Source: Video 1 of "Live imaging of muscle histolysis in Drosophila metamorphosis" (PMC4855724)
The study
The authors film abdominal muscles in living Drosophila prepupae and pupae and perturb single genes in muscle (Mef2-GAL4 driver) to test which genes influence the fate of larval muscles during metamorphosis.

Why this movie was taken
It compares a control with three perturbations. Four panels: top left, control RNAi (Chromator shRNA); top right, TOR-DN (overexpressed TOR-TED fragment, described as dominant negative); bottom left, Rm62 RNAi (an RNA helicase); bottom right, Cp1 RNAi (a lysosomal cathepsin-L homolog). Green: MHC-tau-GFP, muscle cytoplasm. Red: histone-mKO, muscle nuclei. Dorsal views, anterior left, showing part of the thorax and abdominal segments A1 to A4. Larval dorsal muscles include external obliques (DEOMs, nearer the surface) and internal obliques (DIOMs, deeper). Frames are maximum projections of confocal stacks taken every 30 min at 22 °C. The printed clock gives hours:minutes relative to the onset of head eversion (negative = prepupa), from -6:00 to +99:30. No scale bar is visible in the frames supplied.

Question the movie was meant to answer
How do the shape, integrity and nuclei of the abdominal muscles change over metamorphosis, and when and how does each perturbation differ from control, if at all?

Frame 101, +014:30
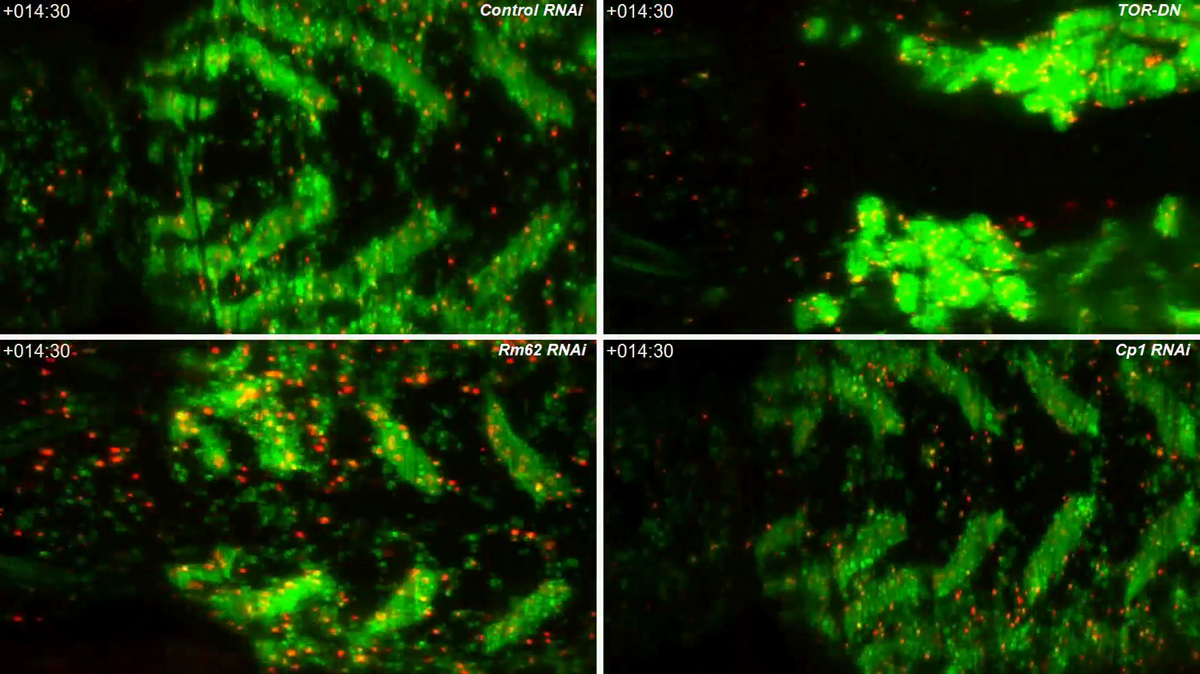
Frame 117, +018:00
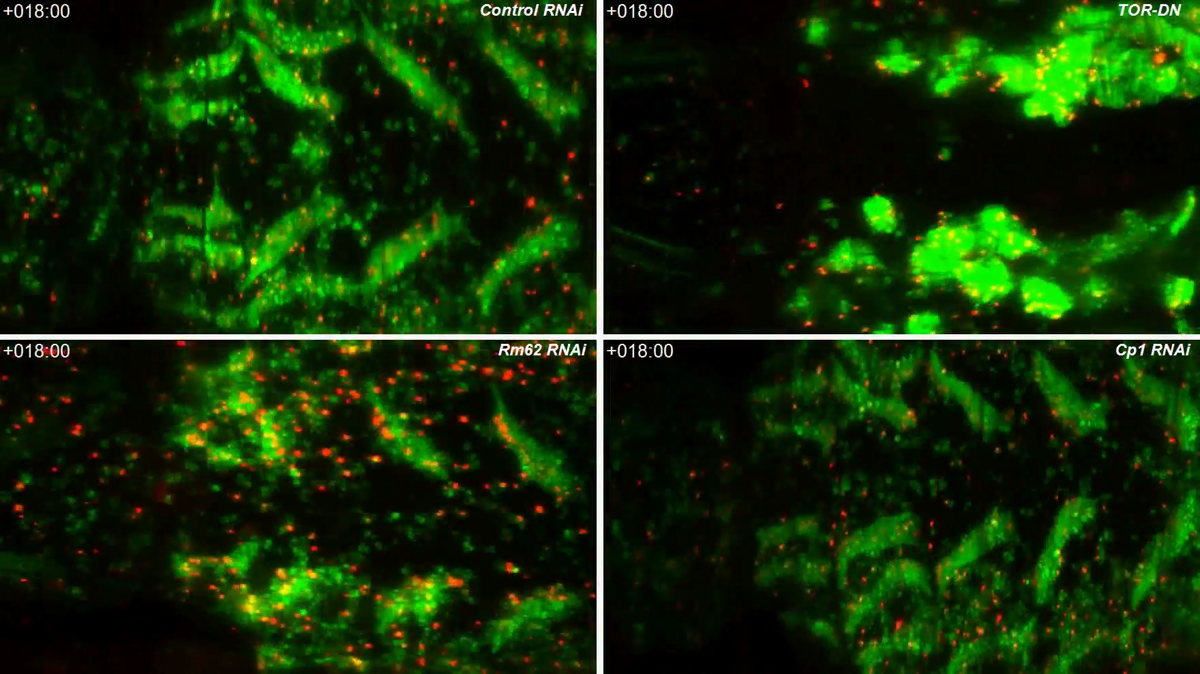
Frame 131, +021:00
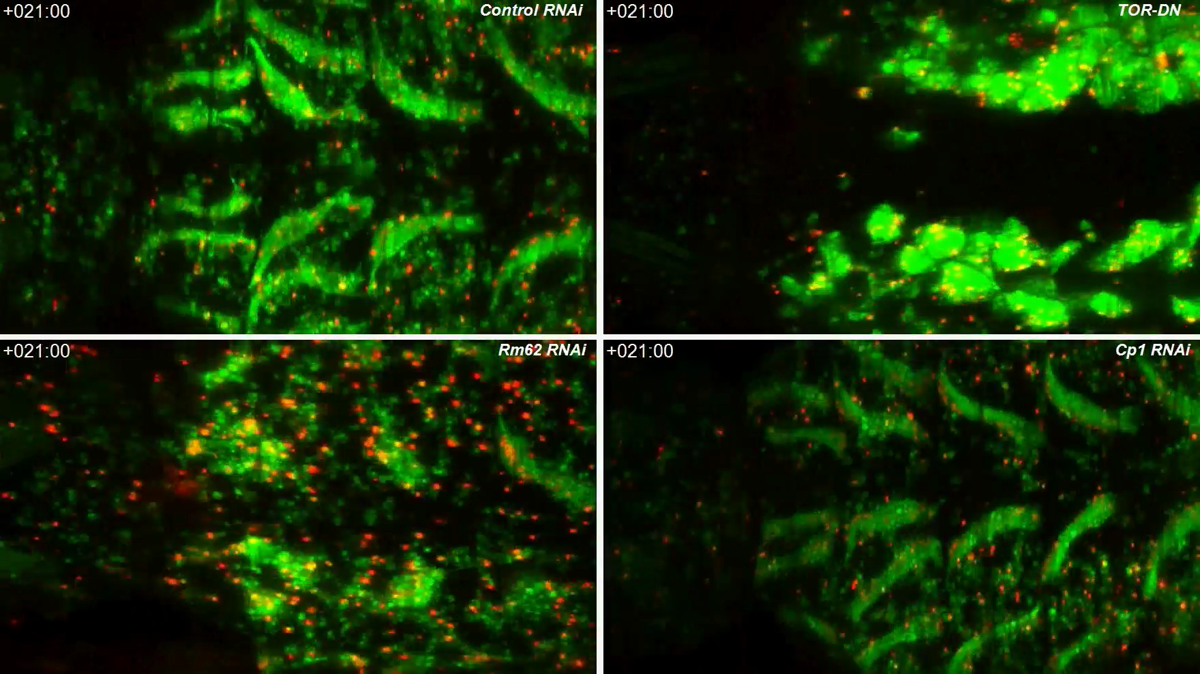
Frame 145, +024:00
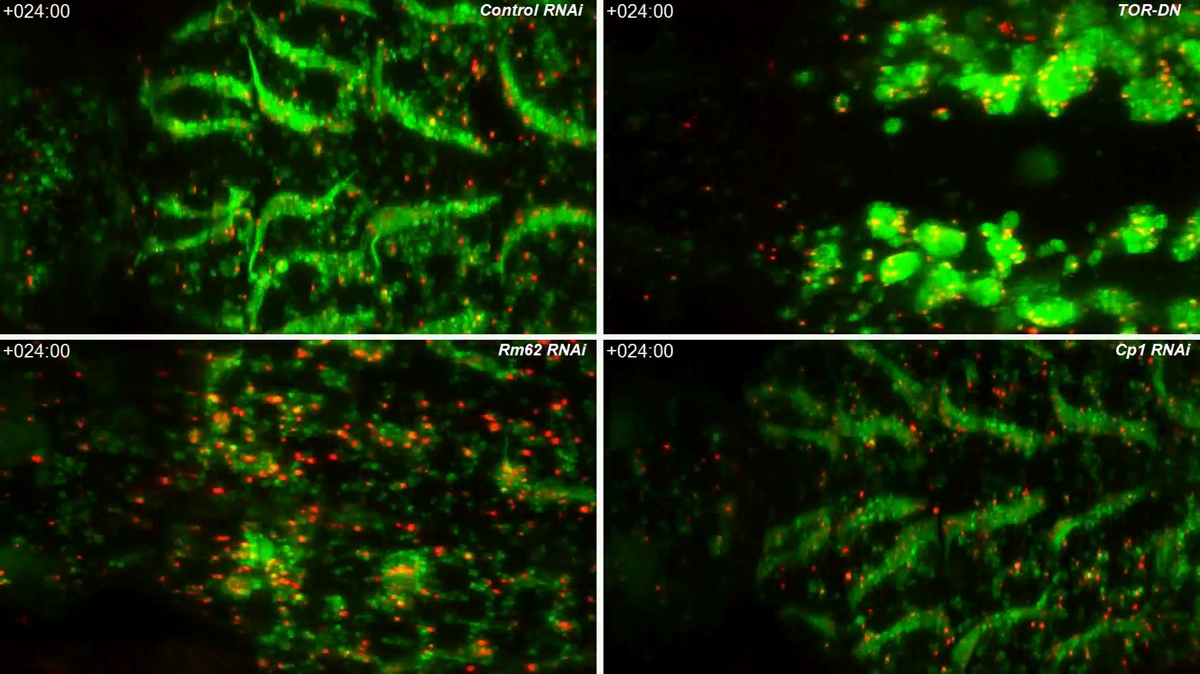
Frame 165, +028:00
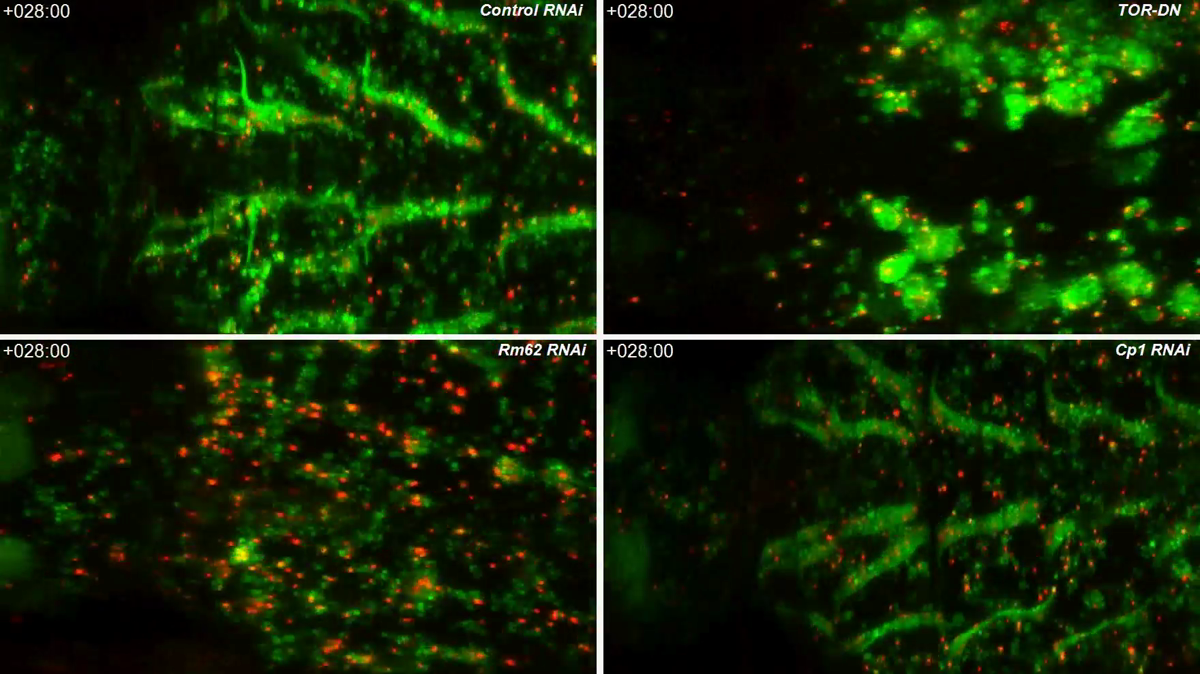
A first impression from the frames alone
Two different routes of larval muscle destruction: nucleated round bodies versus dispersed MHC specks and bare nuclei. In TOR-DN, fibres round up into large, MHC-rich bodies from about +14:30. These split into smaller pieces, many still carrying a nucleus and MHC together at +36:00 to +46:00. In Rm62 RNAi, bands become granular in place from about +17:30. By +28:00 they are fine MHC specks among large, MHC-poor nuclei, and the MHC specks fade before the nuclei. Losing internal obliques therefore looks like two processes, not one. My inference is detachment with sarcolyte formation in TOR-DN, and breakdown in place with separate fates for cytoplasm and nuclei in Rm62. Different debris clearance could also contribute.

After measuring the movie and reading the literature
Large versus small fragments of dying fly muscle
In one filmed pupa of each kind, dying larval muscles break into large lumps when a piece of the TOR protein is overproduced and into small specks when Rm62 is silenced, as the authors already reported; in both, the muscle label fades while most nuclei remain, so the movie does not show two separate ways of dying.

What cannot be decided comes first. There is one pupa per genotype, no membrane, caspase or hemocyte marker, and no way to separate the two muscle layers inside the TOR-DN clumps. Neither other movie contains these genotypes. Detachment, mechanism and clearance are untested.

What is seen: in TOR-DN, muscle gathers into large bright bodies; in Rm62 the debris is fine. At +21:00 the share of muscle signal in large structures was 0.80 against 0.57, with control at 0.61. The contrast is gone by +46:00. TOR-DN clumping begins near +5 to +6:30, sooner than the first reader wrote.

The comparison is not internal muscle against internal muscle. External sheets are still whole in TOR-DN at +4:30, when control sheets have broken up; the paper counts 89.6% of 48 intact at +4 h in 8 pupae (Fig. 9a). In Rm62 external debris is already present before internal bands fragment at about +17 to +24. Even there, 'in place' is only half the story: 2 of 4 separable bands compacted into rounder clumps and 2 did not.

The central inference was that cytoplasm and nuclei have separate fates in Rm62. The same order of loss occurs in both pupae. From +21:00 to +46:00 muscle signal falls to 16% in TOR-DN and 18% in Rm62 while 104/146 and 158/210 nuclei remain. Other thresholds keep this pattern, although from +32:30 Rm62 retains relatively more green and fewer nuclei.

Nuclei in Rm62 debris are not bare at +46:00: 117/156 have MHC nearby, against 54/64 in TOR-DN, with chance at 0.30 and 0.22. By +57:00 the gap is clear, 57/120 against 55/74. Shifting Rm62 by 11 to 16 h, to allow roughly for its earlier break-up, removes it in 3 of 3 comparisons. Two results go the other way: stronger bleed correction widens the +46:00 gap (0.21 at 12%; at 20% Rm62 falls to chance), and the shift is my own approximation, chosen after the gap was known.

The source paper already states the main contrast: larger sarcolytes after condensation of both layers in TOR-DN, control-sized sarcolytes in Rm62 (Figs. 4 and 6). It draws one sarcolyte route for both, and shows true spheroids only for AMPK-alpha RNAi. I found no nucleus-MHC score there.

Verdict: a published difference in fragment size and timing; two processes are not shown, and not excluded. Low interest.

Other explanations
(a) Two distinct death processes of internal muscle (detachment in TOR-DN; separate cytoplasm and nuclear fates in Rm62). For: size difference, same-clock gap at +57:00, 2 of 4 bands not rounding. Against: order of loss shared, gap absent on age shift, 2 of 4 bands compact, layers inseparable in TOR-DN; no attachment marker. About 12%. 
(b) Different clearance of debris, including faster loss from small pieces. Could explain the later gap; cannot by itself explain size at first fragmentation. No hemocyte label, untested. About 10% as main cause. 
(c) Display artefact (saturation, red-green overlap, chroma blur). Contributes to the 'bare nuclei' look, as shown by the bleed series; does not explain the large bodies. About 3% as main cause.

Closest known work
Nearest: PMC4855724 itself, opened; same movie, same size, timing and layer differences; left as new is only the counting of MHC and nuclear persistence, which removes rather than adds a claim. Nearest other paper: PMC6030163 (Thin in DEOM death), opened in passages: smaller, rounded muscles mark normal DEOM histolysis onset; no Rm62 comparison in those passages. PMC12393715, opened in passages: hemocytes decompose larval muscle into sarcolytes; different question. PMC4785973, opened in passages: TOR in atrophy of the same muscles; no fragment comparison returned. PMC5504860: search abstract only.

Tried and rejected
Uncorrected rank test (AUC 0.87 vs 0.85 at +46:00) includes red-green overlap. 20% bleed correction made Rm62 nuclei look bare at +46:00 (0.54 vs 0.46 chance) but exceeds the 5th-percentile floors of 5-9% at late nuclei (also); kept as an adverse result in the 5/12/20% series. My first report said one Rm62 band rounds up after measuring three boxes; scoring all separable bands gives 2 of 4. It also treated the +57:00 lag as a residual difference; the age-shifted test does not support that. Single-fragment tracking not tried at 30 min intervals.

